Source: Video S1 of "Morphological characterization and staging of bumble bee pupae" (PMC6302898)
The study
The authors observe pupae of three bumble bee species kept outside their cocoons, to define developmental stages from external morphology rather than age, and test whether temperature, caste, sex, body size and species affect how long the pupal period lasts. They count this period from the shedding of the larval cuticle to the shedding of the pupal cuticle.

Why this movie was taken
It is part of the basic description of pupal development. It is a time-lapse of one Bombus impatiens queen pupa, untreated, in a single panel. There is no stain or fluorescent marker; colours are those of the animal itself. The body parts the authors follow in the study are the compound eyes, face, antennae, legs, mesosoma (thorax region) and metasoma (abdomen region). The frame interval, total time, rearing temperature of this individual and scale are not stated, and no clock or scale bar is seen in the first and last frames. Many frames are repeats.

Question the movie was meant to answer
What externally visible changes in shape, movement and colour occur in a pupa, in which body parts, and in what order?

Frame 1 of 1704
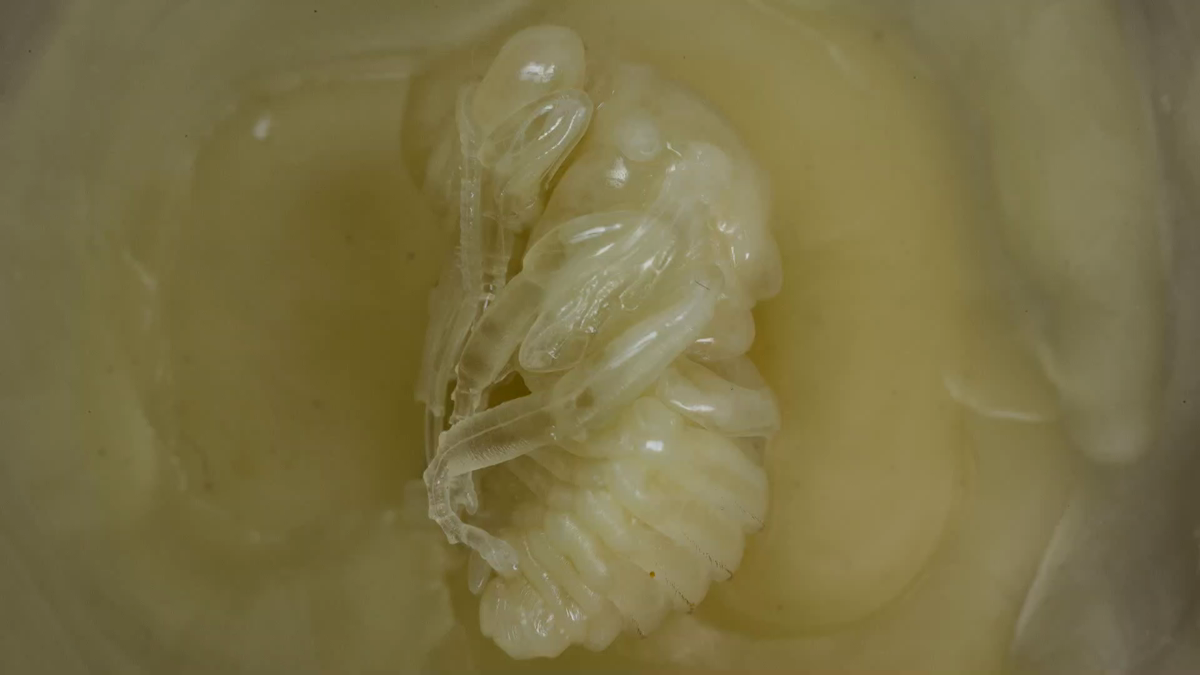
This is a Bombus impatiens queen pupa, a non-feeding stage in which larval reserves are turned into an adult body beneath a thin pupal cuticle. Bee pupae are exarate, so the legs, wings, antennae and mouthparts lie free of the trunk. In other bees, epidermal cells separate from the pupal cuticle (apolysis) and secrete adult cuticle and hairs under it. Ecdysteroid hormones rise and then fall to time these steps; eye cells accumulate screening pigments, and the adult cuticle later darkens and hardens by melanin synthesis and sclerotization. The movie asks in what order such changes become visible across eyes, face, appendages, mesosoma and metasoma, giving developmental landmarks that do not depend on age.

The pupa is now at an early, unpigmented stage. The larval-to-pupal moult has already everted the appendages: jointed legs fold along the ventral side, and short, sac-like wing pads lie against the mesosoma, not yet expanded as adult wings. No dark eye, claw or hair pigment shows, and the cuticle is clear enough to reveal pale tissue inside the legs. The creamy, segmented metasoma probably owes its opacity largely to fat body, the main energy store. A single frame cannot show movement or exact age.

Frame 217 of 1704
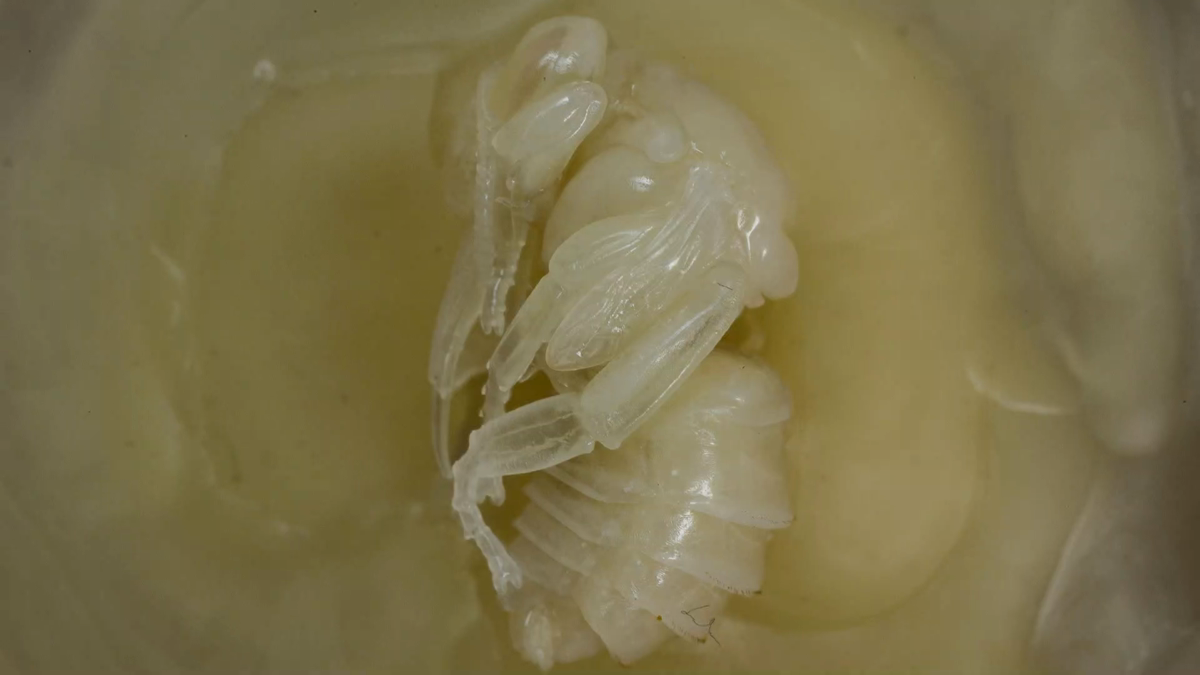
The pupa is remodelling its trunk and legs before any clear adult pigmentation. Most of the metasomal change comes first: soft, rounded folds give way to broader, smoother plates with distinct overlapping edges by about frame 37, while a gap opens at the waist and then deepens more slowly. In Hymenoptera this waist lies behind the first abdominal segment, which joins the thorax as the propodeum. Haemolymph redistribution and muscle contraction probably reshape the still-flexible body, along with epidermal remodelling. A change of posture could also expose a waist that was already forming.

The upper hind-leg segment becomes broader and more uniformly milky, and a foreleg segment beside the head also turns opaque. Growing tissue probably fills these cuticular sacs, although fluid shifts or separation of epidermis from cuticle could contribute. The wing pads stay short. The compound eye gains a faint pinkish tint with a sharp margin by about frame 145 and holds it to frame 217, ending up about 14% darker than the head capsule behind it. This is probably the first screening pigment, matching the pink-eyed phase that opens eye colouring in honey bees (PMC4273664), although the whitening of the neighbouring head adds to the contrast.

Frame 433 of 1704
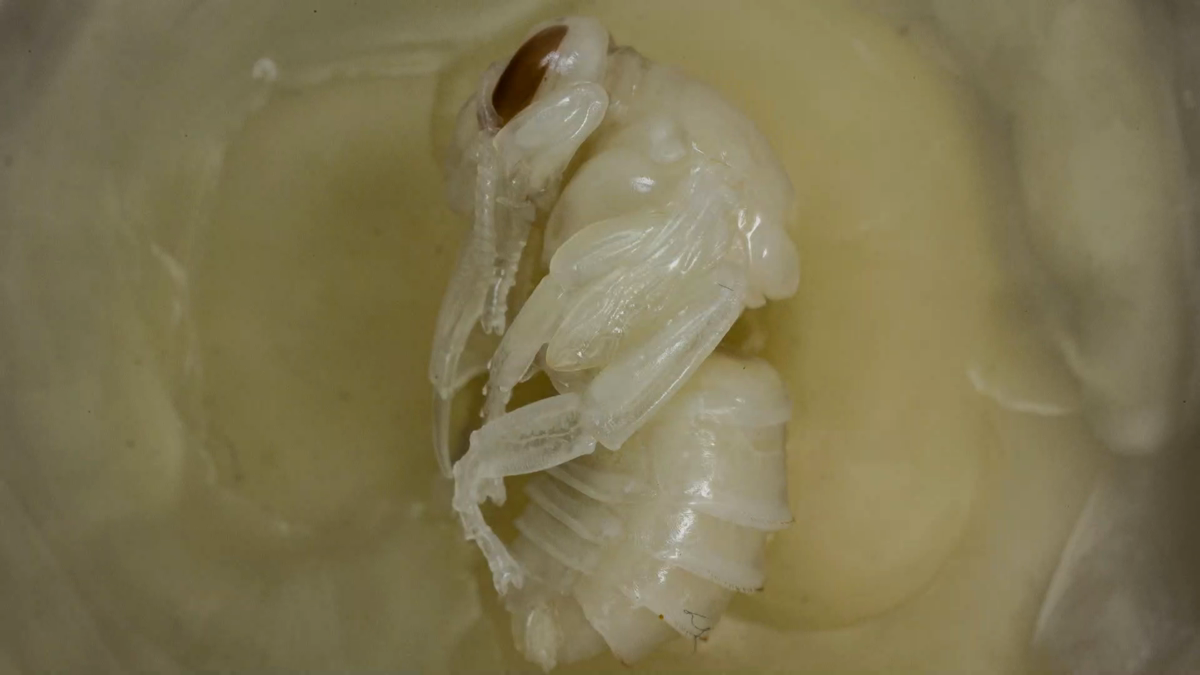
The compound eyes are now making their screening pigments, while the rest of the body remains unpigmented. The pale pink tint holds almost steady to about frame 241, turns faintly tan by frame 289, then deepens steadily through orange-brown to dark reddish brown by frame 433. The colour stops sharply at the eye margin, and the surrounding head stays creamy. This fits pigment building up in ommatidial cells beneath clear cuticle, rather than cuticle tanning. In other insects these pigments are largely ommochromes, made from tryptophan and stored in granules; they shield ommatidia from stray light, so the eye is being prepared before adult use. Honey bee eyes pass through a similar pink-to-brown series while the cuticle is still colourless (PMC4273664).

The wing pads and hind-leg segments also become slightly whiter and more opaque, probably as epidermis lays down adult cuticle or separates from the pupal cuticle. The trunk hardly changes shape, so the early remodelling has largely settled and eye colour becomes the clearest landmark.

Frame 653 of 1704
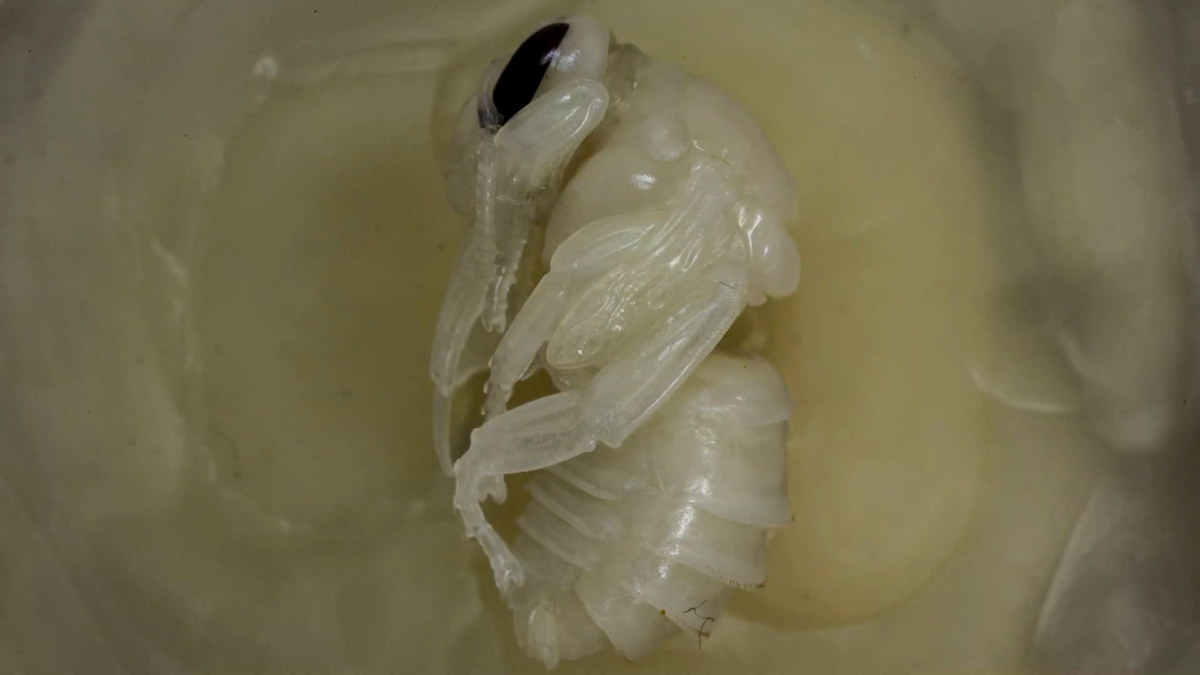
The compound eyes carry on pigmenting until they absorb nearly all visible light, while the rest of the pupa stays unpigmented. The eye passes from reddish brown to very dark brown by about frame 543 and is almost black by frame 580, with little further change to frame 653. Pigment granules probably keep accumulating in the ommatidial cells. The plateau may only mean that the colour has saturated, so synthesis could continue unseen.

No part of the body turns brown. The legs, mesosomal back and metasoma dim only about as much as the background; the head capsule, face and pronotum dim about 7–15% more, but without reddening. Changing tissue under clear cuticle is a likelier cause than tanning. Eye pigmentation and cuticle darkening are therefore separately timed. In honey bees, the ecdysteroid peak falls in the pink-eyed phase and the titre is dropping fast by the brown-eyed phase, when the cuticle is still unpigmented (PMC4273664); a similar sequence is likely here. The lower hind-leg segment loses some of its granular inner texture and looks more ridged, perhaps because adult cuticle is forming inside. Wing pads and trunk barely change shape.

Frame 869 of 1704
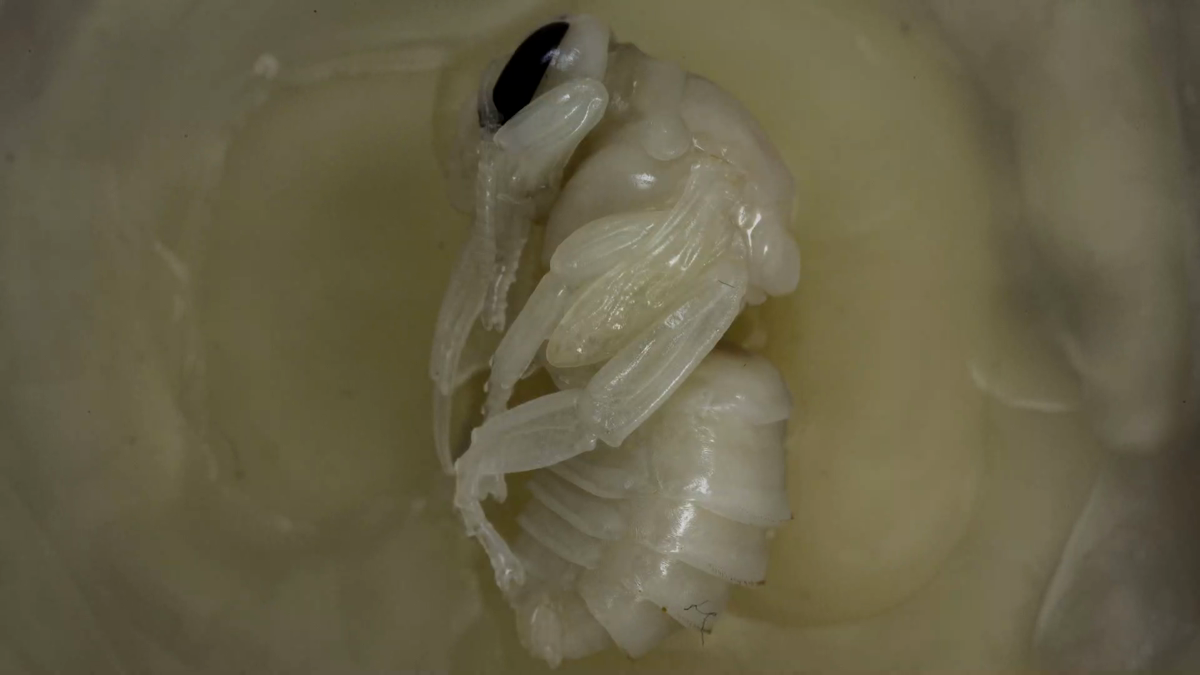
The pupa is probably building adult cuticle beneath the pupal cuticle, with only small outward signs. The eyes stay almost black, and no adult pigment is obvious in the face, antennae, legs or metasoma, so the gap between eye colouring and body darkening is long.

The mesosoma gradually loses its creamy tone, and by frame 869 its dorsal plate looks slightly greyer and pinker than the pale pronotal lobe in front, with a clearer boundary between them. Because the nearby metasoma stays whiter, dimmer lighting alone does not explain this. New cuticle, unpigmented hairs or growing flight muscle could each change how the wall scatters light; very early pigmentation is possible but not established.

The upper hind-leg segment wrinkles for a while: fine surface creases show by about frame 730, become coarsest between about frames 780 and 830, then give way to a smoother surface with a small creased patch left by frame 869. The thin pupal cuticle probably loosens over the adult leg after apolysis and is drawn smooth again as the leg beneath fills it, although passing water loss could also crease it. Wing pads and trunk posture barely change.

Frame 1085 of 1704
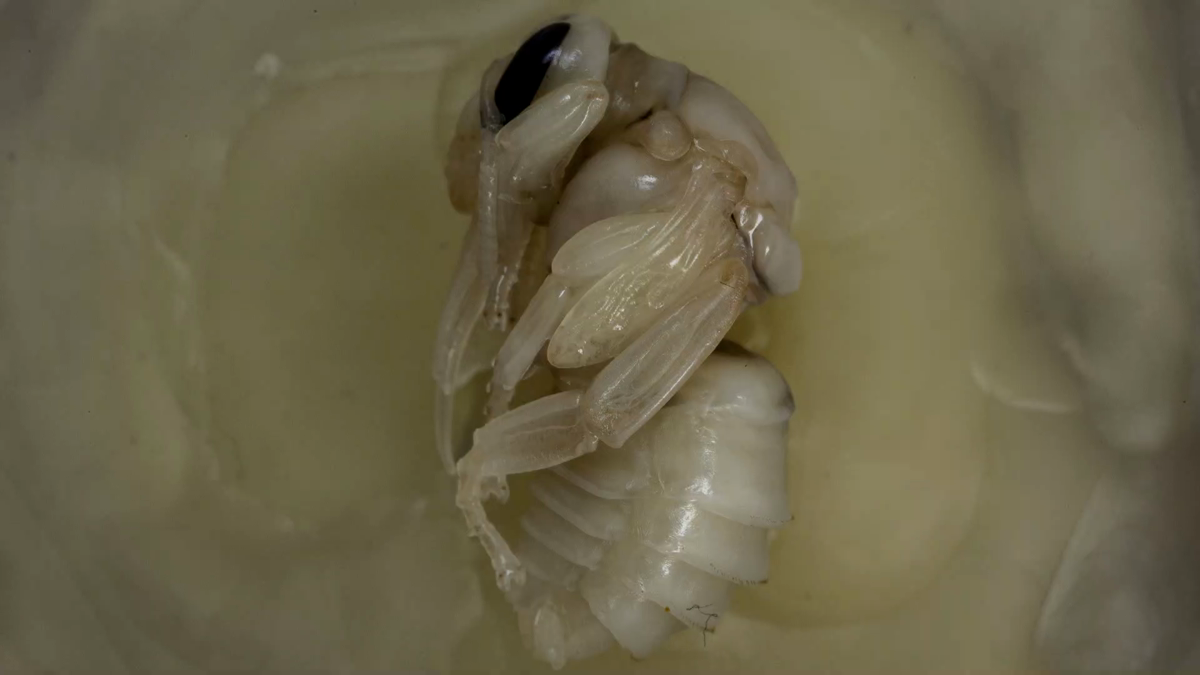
The pupa now starts to pigment and probably harden its adult cuticle, well after the eyes turned black. The mesosoma leads: its seams and wing bases turn faintly tan by about frame 977. By frame 1013 small dark marks appear along the seams and the face is tanning too, and a dark line forms at the mesosoma's rear by frame 1049. The change then speeds up, and by frame 1085 the hind legs and their joints are tan, the pronotum is brownish grey, and a dark edge shows at the front of the metasoma. The claws at the tip of a foreleg are also dark by now, well before the segments that carry them. The rest of the metasoma and the wing pads stay pale.

In other insects, laccase-2 oxidises catecholamines in new cuticle, producing pigment and cross-linking proteins. In honey bees cuticle pigmentation follows the ecdysteroid decline, which probably also permits it here. Seams, joints and claws may darken first because their cuticle is thicker or matures earlier, perhaps stiffening muscle attachments, hinges and hooks. The mesosoma's grey-pink tone at frame 869 may have been an early sign, but still cannot be separated from tissue changes underneath.

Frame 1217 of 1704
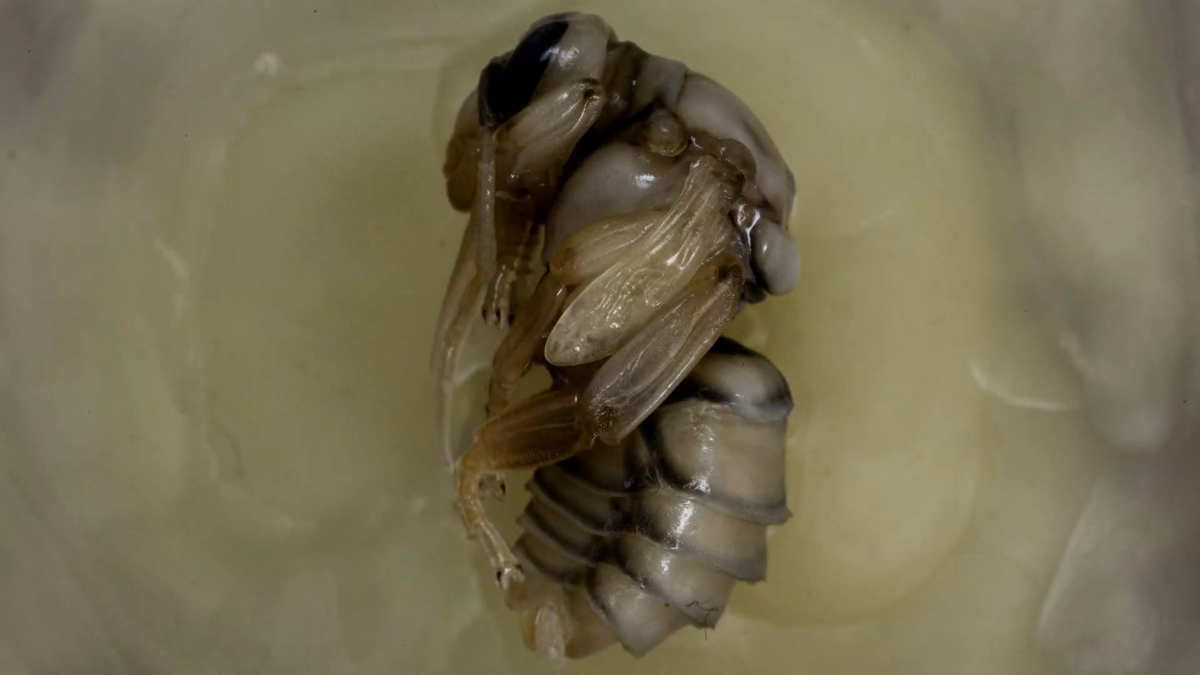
The pupa spreads pigmentation from the mesosoma and joints into the legs, face and metasoma, and does so while the surroundings brighten by about a fifth, so the darkening is real. The legs change first and steadily: the broad lower hind-leg segment, probably the basitarsus because small tarsal joints follow it, turns amber by about frame 1151 and brown by frame 1217. The segment above, probably the tibia, darkens at both ends while its broad outer face lags. The hind claws are dark by about frame 1150, although the tarsal joints bearing them stay pale. The face falls to less than half its earlier brightness, while the ringed antenna hanging in front of it stays much paler. The metasoma follows: its front edge blackens, then grey bands outline plate margins and sides from about frame 1151, leaving plate centres pale.

Epidermal cells are probably secreting pigment precursors on local schedules, with plate margins maturing earlier. Brown legs against grey-black bands may mean different catecholamine chemistry, as in other insects where dopamine melanin gives black and N-β-alanyldopamine gives tan. Hairs probably add little to the bands yet, because in bumble bees black hairs begin to pigment only around the time the appendages blacken (PMC9789693). The wing pads stay mostly pale, and the larger mesosomal plates only turn greyer, so their pigmentation lags behind their seams.

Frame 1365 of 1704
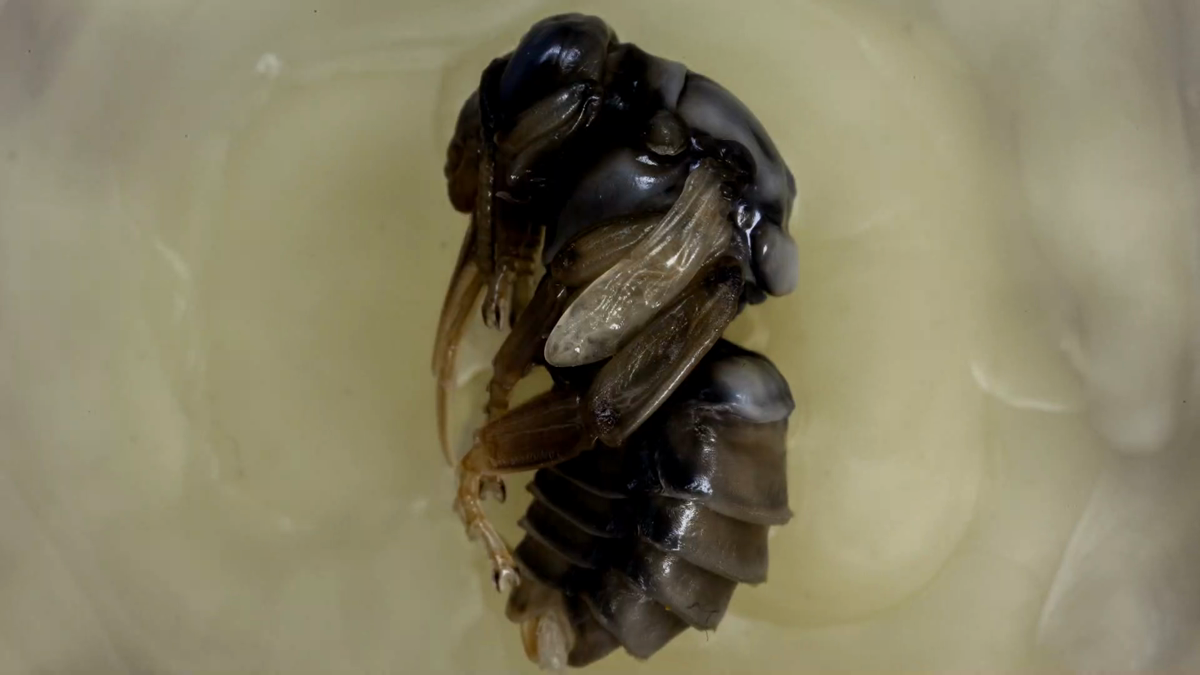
The pupa now melanises most of its body wall, with surroundings that stay as bright or brighter. The face and back of the head blacken until the eye barely stands out, and the antenna follows later, turning brown by about frame 1300 and dark by frame 1365. The side of the mesosoma turns slate-dark, and the tibia's outer face catches up with its ends. On the metasoma, pigment spreads from the plate margins into the centres, so the bands merge into brown-black plates. The small hind tarsal joints and metasomal tip stay tan. Phenoloxidase-type enzymes are probably still tanning and hardening cuticle at locally different rates.

The top of the mesosoma and rear of the first metasomal plate turn grey but remain strikingly paler than their surroundings. Adult *B. impatiens* carry yellow hairs there and mostly black hairs farther back. In this species yellow pigment enters the hairs only about 12 hours after emergence, yet yellow-fated hairs can already be told apart in late pupae by their lack of melanin (PMC9789693). A layer of such colourless hairs under the pupal cuticle may be masking darker cuticle. The side of the mesosoma also bears yellow hairs in this species but darkens here, so hair colour alone may not explain the pattern. The wing pads stay pale and short, probably holding folded adult wings.

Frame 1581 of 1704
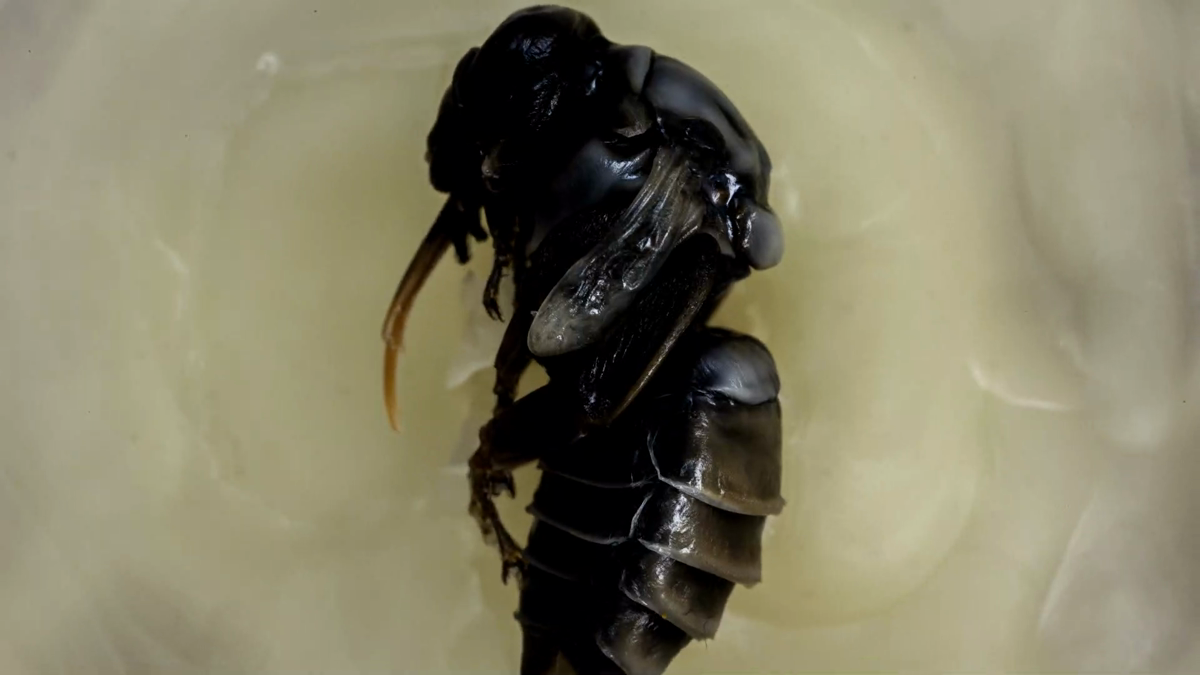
The pupa is completing its dark adult colouring and has begun to move before its final moult. The tibia and basitarsus deepen steadily from brown to nearly black, and the lagging tarsal joints follow after about frame 1473, long after the claws beyond them; leg pigmentation therefore does not simply run from base to tip. The long mouthparts stay amber, which also suggests local control of tanning. Fine streaks now show on the head and hind tibia, probably dark hairs flattened under pupal cuticle.

The wing pad turns from milky to translucent grey along its middle from about frame 1471, while its ribbed base and its tip stay paler. Resorption of moulting fluid, as in other insects, would clear it, although wing pigment or the darkened leg behind could contribute.

The metasoma lengthens gradually from about frame 1437, carrying its tip out of view, and whitish creases sharpen along its plate edges from about frame 1507. The pupal cuticle is probably loosening there as the plates slide apart. Then the head shifts and the mouthparts swing away from the legs by frame 1581. Muscle contraction and haemolymph pressure probably drive this. The wings remain short and no cuticle has visibly come away, so emergence is not yet established.

